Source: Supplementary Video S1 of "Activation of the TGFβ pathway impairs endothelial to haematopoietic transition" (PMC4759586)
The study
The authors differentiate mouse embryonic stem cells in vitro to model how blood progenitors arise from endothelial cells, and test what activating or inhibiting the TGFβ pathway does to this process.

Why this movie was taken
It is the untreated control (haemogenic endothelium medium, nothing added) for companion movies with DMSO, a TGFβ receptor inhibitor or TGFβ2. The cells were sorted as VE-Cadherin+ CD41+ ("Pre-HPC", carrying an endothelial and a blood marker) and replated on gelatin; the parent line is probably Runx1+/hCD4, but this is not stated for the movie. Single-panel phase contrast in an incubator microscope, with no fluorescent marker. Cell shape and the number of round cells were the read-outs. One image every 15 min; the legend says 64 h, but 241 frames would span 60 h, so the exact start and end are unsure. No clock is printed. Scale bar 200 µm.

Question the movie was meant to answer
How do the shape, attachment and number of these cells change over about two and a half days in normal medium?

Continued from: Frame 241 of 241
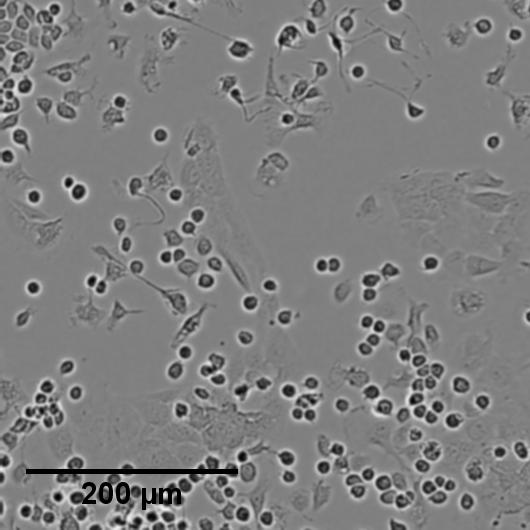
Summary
These sorted cells carry an endothelial and a blood marker, and their shape depends largely on how strongly they hold the gelatin and one another. At 0 h, about ten sparse spindles or polygons lay among spheres and debris. Until about 7.5 h, the attached cells crawled and made brief contacts. From 7.5 to 30 h, cells repeatedly rounded, alone or as contracted pairs, and some spread again, so rounding was not a one-way step; near 19 h one rounded cell clearly divided. By 37.5 h, flat, cohesive, endothelial-like islands coexisted with grape-like clusters of compact cells. By 45 h, two islands had fused into a sheet. Compact cells rose about 1.6-fold between 45 and 52.5 h, mostly in the last two hours or so, too abruptly for division alone, so entry from outside the field must have contributed, while the sheets persisted. From about 55 h to the end near 60 h (frame-based timing), most compact cells exchanged neighbours within one frame interval, one raft stayed packed and grew to about 20 cells, total number showed no clear rise, and ruffled or long-tailed cells became conspicuous. A cell that broke into beads, and other fragments, suggested scattered death. Known endothelial-to-haematopoietic transition could produce the loose cells, but release from a sheet was never traced.

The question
The movie answers the question partly. Shape, attachment and number are clear at the population level: sparse cells (frame 1) form islands and compact clusters (frame 151), and the field ends with many more round, loosely attached cells beside persistent sheets (frames 211 to 241). Frames 91 to 121 show that rounded cells can spread again. The source of the increase is less clear, because 15-minute sampling misses most cleavages, cells cross the field edge, and packed cells are hard to count. Without a marker, round cells cannot be proved to be blood, nor flat ones endothelial. As an untreated control, the movie alone says nothing about what TGFβ changes. By eye, the DMSO companion ends with the same two forms, whereas the TGFβ2 companion ends mostly as a flat network with few loose, compact cells.

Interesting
1. Rounding was reversible: one large body stayed compact for over two hours before flattening (frames 91 to 105). The cells may pass through an uncommitted adhesive state, and some compact bodies are contracted pairs or dividing cells (frames 76 to 78). Reversal is well supported, its meaning uncertain. Imaging every two minutes with Runx1, VE-Cadherin and cell-cycle reporters would separate these.

2. Halo-free outlines in the central sheet (frames 224 to 238) suggest blood-like cells crawling underneath, as progenitors do under stroma in other cultures [PMC6209430]. Confidence is low to moderate, since frame 241 also fits sheet remodelling. Confocal stacks of mosaically labelled cells, with CD41 and CD45 staining, would show which layer they occupy.

3. Ruffled cells and small cells with tails or forked processes up to about 100 µm (frames 228 to 241) could be macrophage-like progeny, or adherent cells slow to release their rear. One ruffled cell seemed to engulf apoptotic beads (frames 156 to 163), which favours the first. The shapes are clear, the identity a guess. F4/80 or CD11b staining and bead uptake would test the first, and live integrin or paxillin imaging the second.

